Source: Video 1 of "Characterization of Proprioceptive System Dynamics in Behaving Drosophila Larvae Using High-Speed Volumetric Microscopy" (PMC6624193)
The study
The authors use SCAPE, a fast 3D light-sheet method, to follow the position, shape and calcium activity of multidendritic proprioceptive neurons in unrestrained larvae.

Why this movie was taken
It is the first description of how the ventral class I neuron vpda moves. A second-instar larva (221-Gal4, UAS-CD4-tdGFP) crawls in a water-filled channel 300 µm wide. Membrane GFP is a static marker, so brightness does not report calcium. Class IV neurons are also labelled. Grey images are maximum-intensity projections with square-root scaling; the matching figure uses a 95 µm depth range from a 160 µm volume to exclude gut autofluorescence. Top: ventral view; bottom: apparently the side view. Posterior is left. Imaged at 10 volumes per second; printed clock in seconds, but many file frames are repeats and the clock may not run continuously. Scale bar 100 µm.

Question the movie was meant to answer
What happens, if anything, to the shape and position of vpda dendrites as the larva crawls?

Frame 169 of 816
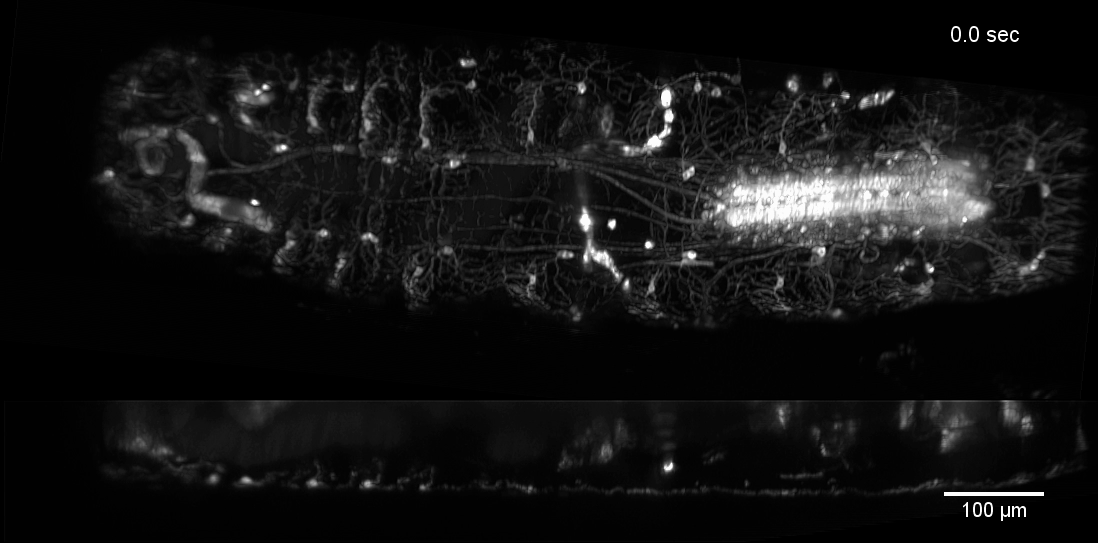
The larva carries a repeated set of sensory neurons beneath its body wall, two mirror-image rows on the ventral side, with membranes outlined by CD4-tdGFP. In each hemisegment, vpda, a class I proprioceptor, sends a main dendrite out from its soma with finer side branches, while class IV neurons contribute part of the surrounding mesh. Axons from the body wall join nerves that run forward into the ventral nerve cord, the densely labelled structure in the anterior half. In forward crawling, muscle contraction normally passes segment by segment from tail to head. The experiment asks whether that wave deforms vpda dendrites enough to provide a mechanical signal. The static label can show this deformation but not the neurons' activity.

The larva already appears to be partway through a contraction. Posterior neurons sit roughly 55 µm apart, against about 120 µm in middle and anterior segments, more than body taper would readily explain. Their arbors are bunched into narrow bands, and in the side view the posterior layer bulges inward, whereas farther forward the arbors are spread in a thin, flat sheet. This probably marks the start of a forward wave, but a single frame cannot establish its direction.

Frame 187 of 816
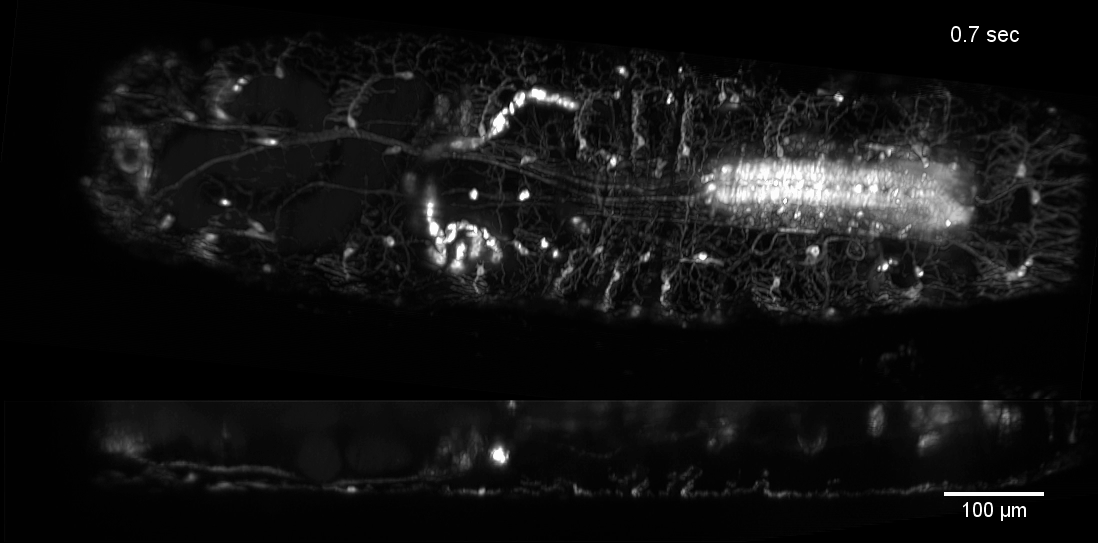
The body-wall muscles are passing a contraction forward, confirming the wave direction suspected earlier. In about 0.7 s by the printed clock, the compressed zone advances roughly 250 µm, from the posterior abdomen to just behind the ventral nerve cord. vpda arbors there are now gathered into narrow bands, with somata about 50 µm apart. The fold falls mainly on the side branches: one arbor narrows along the body axis from about 22 to 9 µm, while its main branch, which runs across the axis, stays about 50 µm long. The side view shows the layer puckered inward, so these branches probably fold with the body wall as the segment shortens. Behind the wave, arbors reopen as segments lengthen, which argues for reversible deformation. Ahead of it, arbors stay spread, so neighbouring vpda cells deform in sequence, a potential signal of segment-by-segment progress.

The viscera move differently from the wall. Bright, beaded internal tubes, possibly Malpighian tubules or other gut-associated tissue, slide abruptly tailward midway through the interval, as the wave reaches their level. Perhaps contraction pushes internal contents into the relaxing posterior segments.

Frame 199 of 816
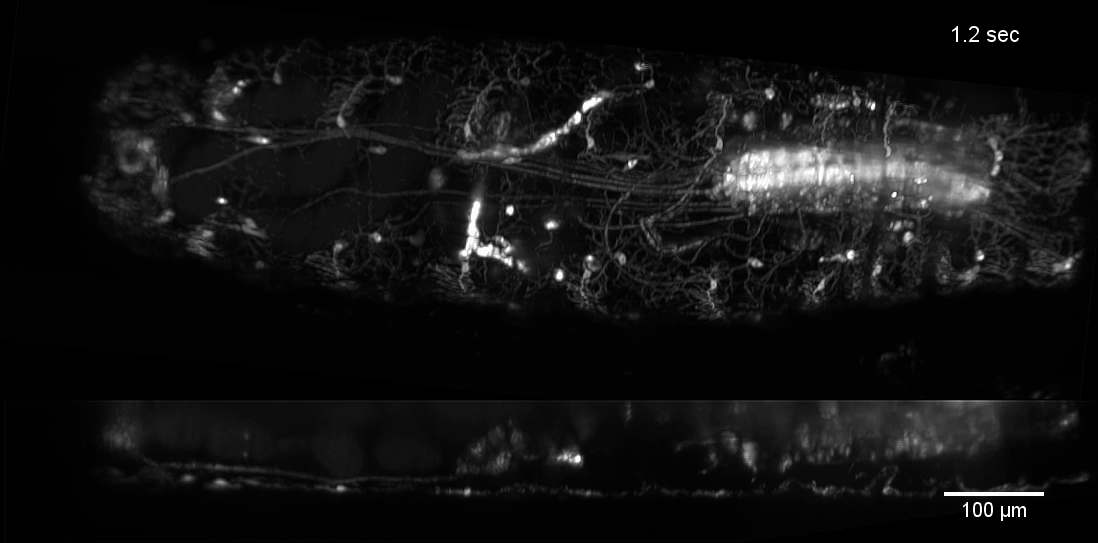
The contraction leaves the mid-abdomen and enters the segments around the ventral nerve cord, so the next vpda cells fold as those behind unfold. Within half a second, vpda somata that were about 50 µm apart separate to roughly 100–125 µm, and the rearmost of their arbors fan open again. This supports reversible deformation. Folding also comes with transport: two vpda cells beside and just behind the cord ride forward about 110–130 µm with the body wall, while the most posterior neurons hardly move. Sensory neurons ahead of the cord hold still until about 0.8 s, then start forward too, gaining more than 40 µm by 1.1 s and heading out of view; the head itself lies outside the field. Each vpda therefore probably experiences folding, displacement and reopening in sequence.

The central nervous system is not rigidly coupled to the wall. The cord's rear end slips slightly tailward, then advances about 30 µm, and the cord appears to tilt or roll, though depth cropping could exaggerate this. Nerves behind it bow into slack loops, which probably spares axons from stretch. The beaded internal tubes now drift forward, reversing their earlier tailward slide.

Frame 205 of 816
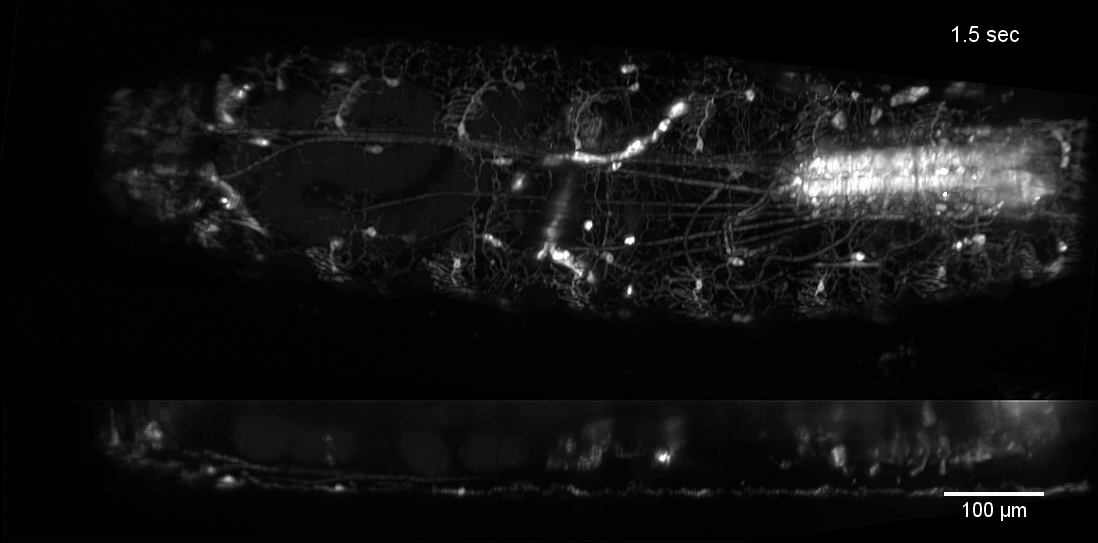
The larva is finishing one stride as it begins the next. Beside the cord, the vpda arbors folded last reopen: one soma is carried forward about 65 µm while its posterior neighbour stays put, restoring their spacing from about 55 to 120 µm. Segments farther forward have left the view, so the wave's end is not seen. With the static label, this again shows mechanical unfolding rather than activity.

At the opposite end, a smooth tube inside the tail advances roughly 70 µm toward nearly stationary neurons, while the tail's outer edge has gained only about 15–25 µm; the side view shows the terminal tissue lifting inward. The tail muscles have probably just started a new contraction, before the anterior segments have fully settled. In other crawling Drosophila larvae, too, the tail steps forward as a wave reaches the head (PMC9199175).

Internal organs lead this step. The beaded tubes slide about 75–110 µm forward and the cord's rear end about 65 µm, while mid-abdominal vpda somata barely move. Forward visceral movement along with the tail, ahead of the surrounding wall, is known from other crawling larvae ("visceral pistoning"). The cord straightens and some nerve slack is taken up, although loops persist, so axons still appear to have reserve length.

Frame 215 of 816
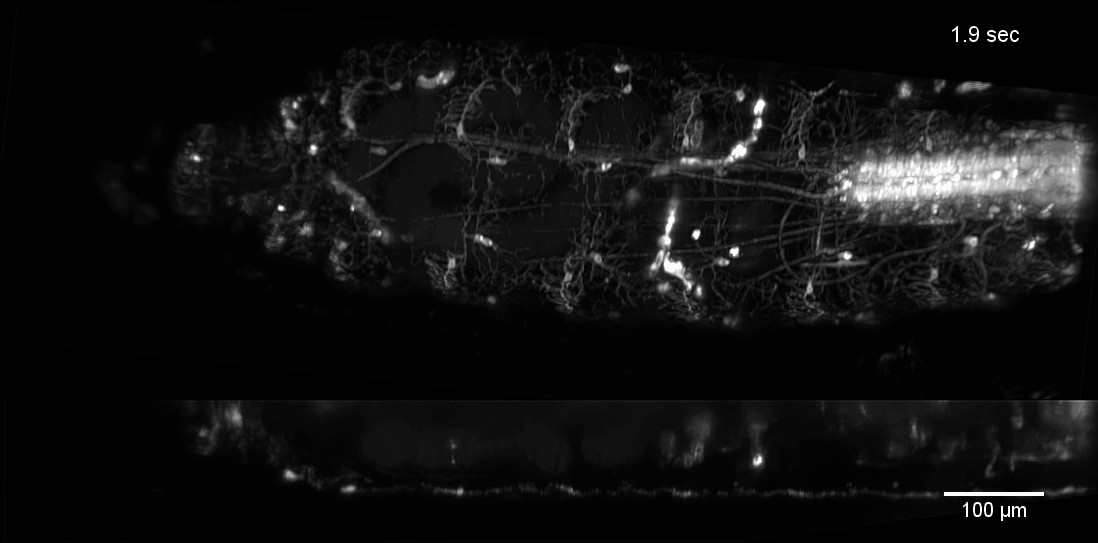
The larva's new stride is now a true body-wall contraction: the tail muscles pull the rear of the animal toward segments that stay planted. On one side, the hindmost clear vpda soma rides about 65 µm forward while the next moves under 10 µm, cutting their spacing from about 110 to 60 µm. The posterior arbors crowd together and lift inward with the wall. More anterior vpda cells remain spread, shifting only about 10 µm tailward, so the wave has not yet reached them.

Internal organs run ahead of this wave. The beaded tubes, and another elongated structure near the tail, glide about 80–120 µm forward past those nearly stationary vpda cells, and the cord's rear end advances about 50 µm. This strengthens the case for visceral pistoning, probably as tail contraction pushes or pulls the gut. Some nerves behind the cord swing into broad arcs rather than pulling taut, so axonal slack probably absorbs the slip between cord and wall.

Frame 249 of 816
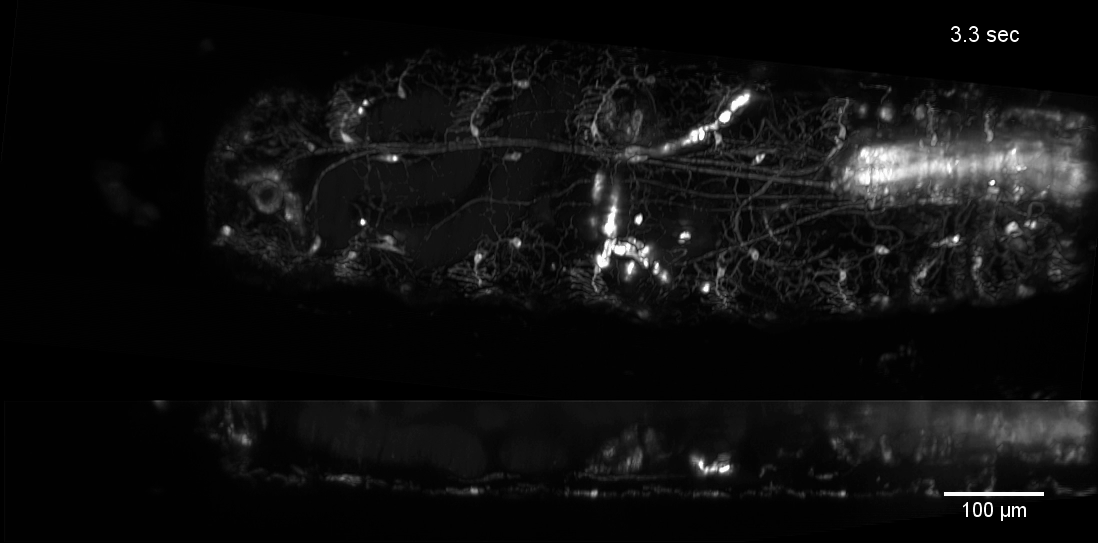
The larva carries this contraction along the abdomen, so successive vpda cells fold and recover. The zone of crowded vpda arbors travels from the tail at 2.1 s to just behind the cord at 3.0 s, roughly 400 µm, and by 3.3 s it flanks the cord, where somata are about 60 µm apart. An arbor beside the cord's rear is spread at 2.8 s, a narrow band across the body axis at 3.0 s, and already widening at 3.3 s. A mid-abdominal vpda rides forward about 160 µm between 2.3 and 3.1 s, farther than the roughly 120 µm between neighbours, then slips slightly back as its segment probably relengthens. Its arbor halves in width while the interval behind it closes and that ahead is still open; its main branch keeps its length. This second stride shows that folding recurs, giving vpda a repeatable mechanical cue.

The beaded tubes ride forward with the tail, hold, then slide about 100 µm tailward between 2.6 and 2.8 s as the wave reaches them, so this reversal belongs to the stride cycle. The cord also drifts slightly back; at 3.3 s the part flanked by the wave blurs, probably as surrounding contraction lifts or tilts it. The cord's front end has left the view.

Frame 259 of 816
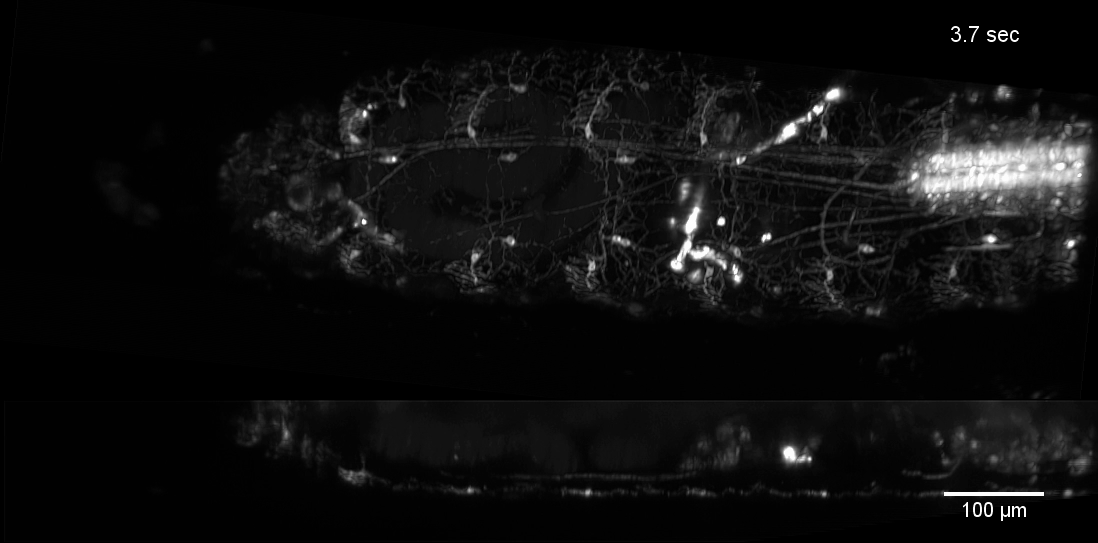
The larva completes its second stride and begins a third. The last contracted segments in view relengthen beside the cord: vpda somata there go from about 55–75 µm apart at 3.3 s to about 120 µm at 3.7 s, as one advances roughly 30 µm and its posterior neighbour slips about 13 µm tailward. Their arbors reopen, while mid-abdominal arbors stay spread and nearly stationary, a resting interval between folds.

The viscera start forward before the tail. The beaded tubes and the cord's rear end have already advanced about 40 and 20 µm by 3.5 s, while the tail is still; it then moves and lifts inward, and organ motion quickens, reaching about 90 and 70 µm in total. This refines my earlier suggestion of a tail-driven push: the extending anterior body, which is out of view here, may pull the organs first, with tail contraction adding to it. The cord's paired, repeated structure sharpens again, consistent with its settling after tilting, and some nerves behind it keep their slack arcs.

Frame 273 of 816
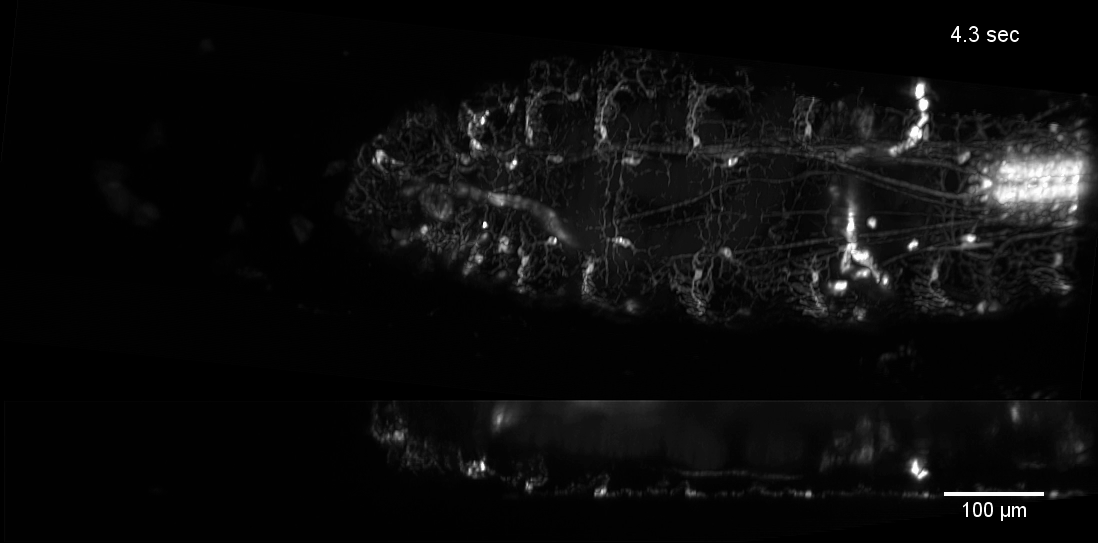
The larva's third wave now recruits posterior segments one after another. On one side, the rearmost clear vpda soma is moving forward by 3.9 s, the next by 4.1 s and the third only after 4.2 s, travelling about 120, 55 and 10 µm. The first pair's spacing falls from about 115 to 55 µm, the second's to about 70 µm. Their arbors narrow, and the side view shows successive inward bumps, so the dendrites probably fold as each segment shortens. Cells farther forward stay spread and slip only a few micrometres tailward, ever more slowly; they were already slipping before the tail began to contract, so this is probably their settling after the previous wave and not a stretch from the shortening behind. The delay between neighbours could give vpda a cue to wave progress.

The viscera make most of their advance early. The cord's rear end gains about 80 µm, mostly by 4.0 s, and the beaded tubes gain 85–155 µm before slowing while the wall wave continues. A smooth, tube-like organ near the tail also slides forward. The slack nerve arc travels with the cord, then fades from view, so its straightening is uncertain.

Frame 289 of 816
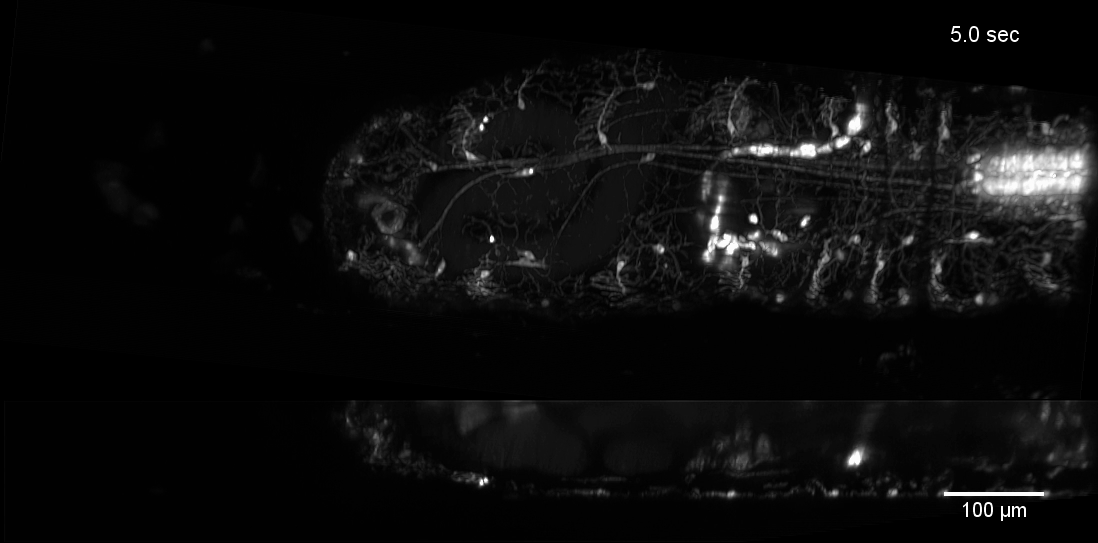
The larva's third wave sweeps the abdomen, advancing about 350 µm in 0.7 s to the segments just behind the cord. Followed on one side, a mid-abdominal pair of vpda somata closes from about 95 to 60 µm by 4.5 s, stays close until 4.8 s, then reopens to 100 µm. The next pair closes only by 4.8 s and remains about 55 µm apart, their arbors narrow bands, while those behind fan out again. The neurons thus share a fold, carry and reopen sequence, staggered from segment to segment. As the hindmost segments relengthen, the tail slips backward, its outer edge by about 25–30 µm.

The beaded tubes barely move until 4.6 s, then shift about 140 µm tailward, fastest as the folds reach them. Dim rounded masses, possibly gut, now fill the reopened posterior, supporting backward displacement of contents by the passing squeeze. The cord slips back only about 10 µm, and posterior nerves form smooth arcs rather than taut lines, so some slack persists even after relengthening.

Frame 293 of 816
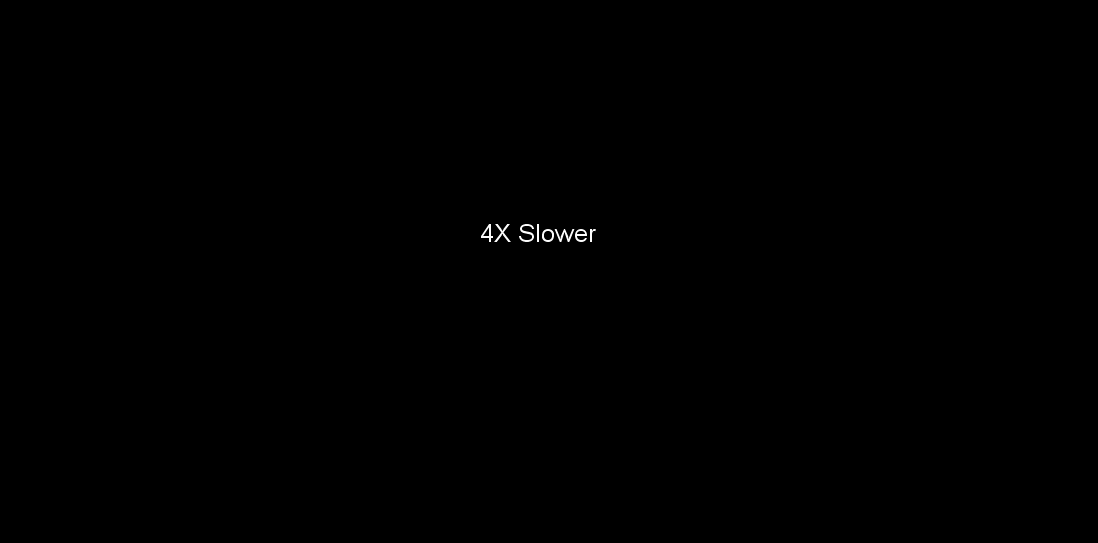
The larva is out of view here, so this interval adds nothing about how its neurons or muscles behave. A title card announcing fourfold slower playback replaces it, and the third wave was last seen at 5.0 s with vpda arbors just behind the cord still folded. Whether those cells reopened in turn, as their neighbours did, is not shown.

Slower playback should make it easier to follow one vpda through folding, transport and reopening, and to judge whether its dendrites lead, match or lag the body wall. At 10 volumes per second, a segment's roughly half-second fold spans only about five volumes, so slowing the movie cannot reveal faster dendrite movements. If it replays the same crawl, its strides should not be counted as new evidence of repeatability.

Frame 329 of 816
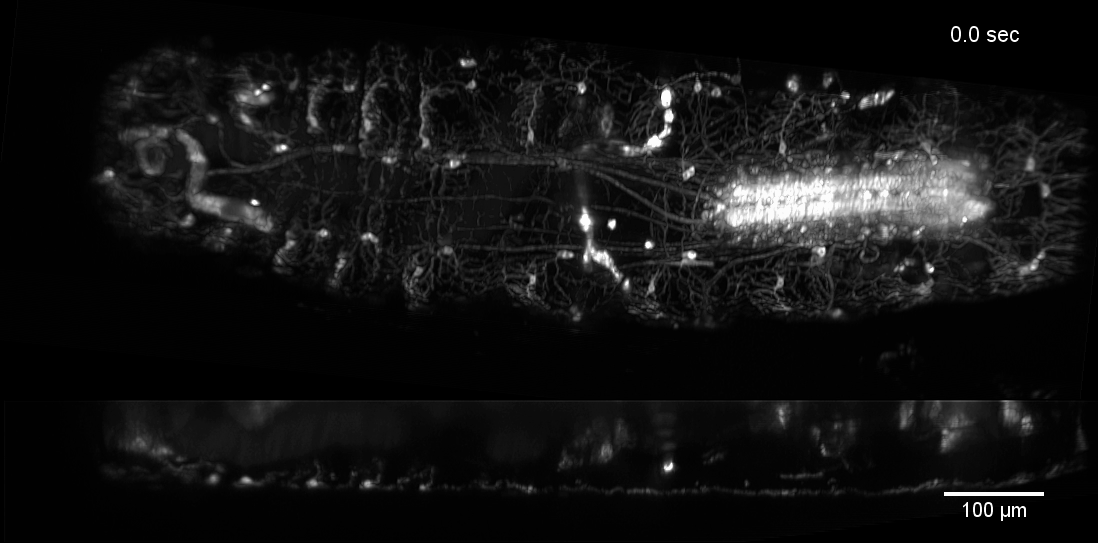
The larva is again mid-contraction, with the wave in the posterior abdomen. The clock has restarted at 0.0 s and the pattern matches my first note, so this is probably the same crawl replayed and not a fourth stride.

Posterior vpda somata sit about 50–60 µm apart on one side. On the other, spacing rises from about 50 to 75 and then 110–120 µm across successive segments, as expected where segments ahead of the contraction have yet to shorten. vpda arbors in the shortened segments are pressed into narrow bands or arcs across the body axis, and the side view shows small inward bumps there. Arbors beside the ventral nerve cord fan out in a flat sheet.

Some nerves behind the cord run fairly straight, while a process beside it curls into a hook, so slack probably differs among nerves. The beaded tubes lie mid-abdomen, ahead of the folds, which makes this a useful starting point for following their later tailward slide.

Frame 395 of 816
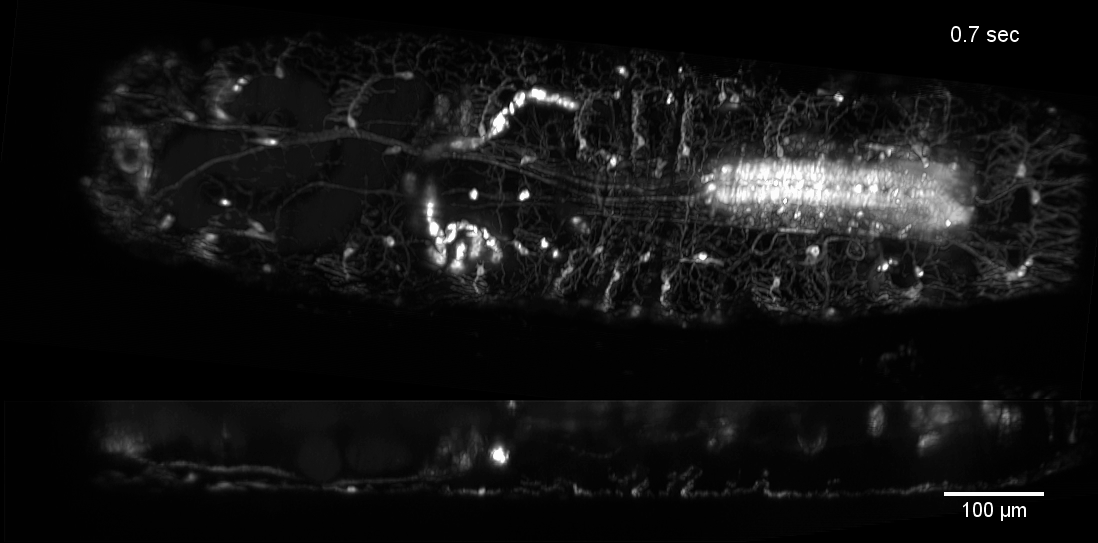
The larva carries its contraction forward, and the slower replay resolves the order of events for individual vpda cells. One mid-abdominal soma moves only about 20 µm by 0.3 s while its posterior neighbour closes from about 105 to 50 µm. Its arbor has already halved in width by then, although the interval ahead is still about 105 µm, so the dendrites follow the shortening behind the soma. The comb's side branches collapse while the main branch, lying across the body axis, keeps its length of about 50 µm. The pair then rides forward together, about 90 µm more by 0.7 s, with arbors held as narrow bands. The next pair closes from about 125 to 50 µm only by 0.6–0.7 s. Narrowing shows no clear lag behind the wall at this sampling, so folding is probably passive. Bands form at similar levels in both rows, indicating bilateral contraction.

Behind the wave, the rearmost arbor fans open by 0.3 s, and its soma then slips about 20 µm tailward, as does the tail, probably as those segments relengthen.

The viscera hold until about 0.3 s. The beaded tubes then slide about 150 µm tailward, mostly before 0.6 s, and one crumples into loops, suggesting slack rather than a pull along its length. Rounded masses, probably gut, fill the reopened posterior.

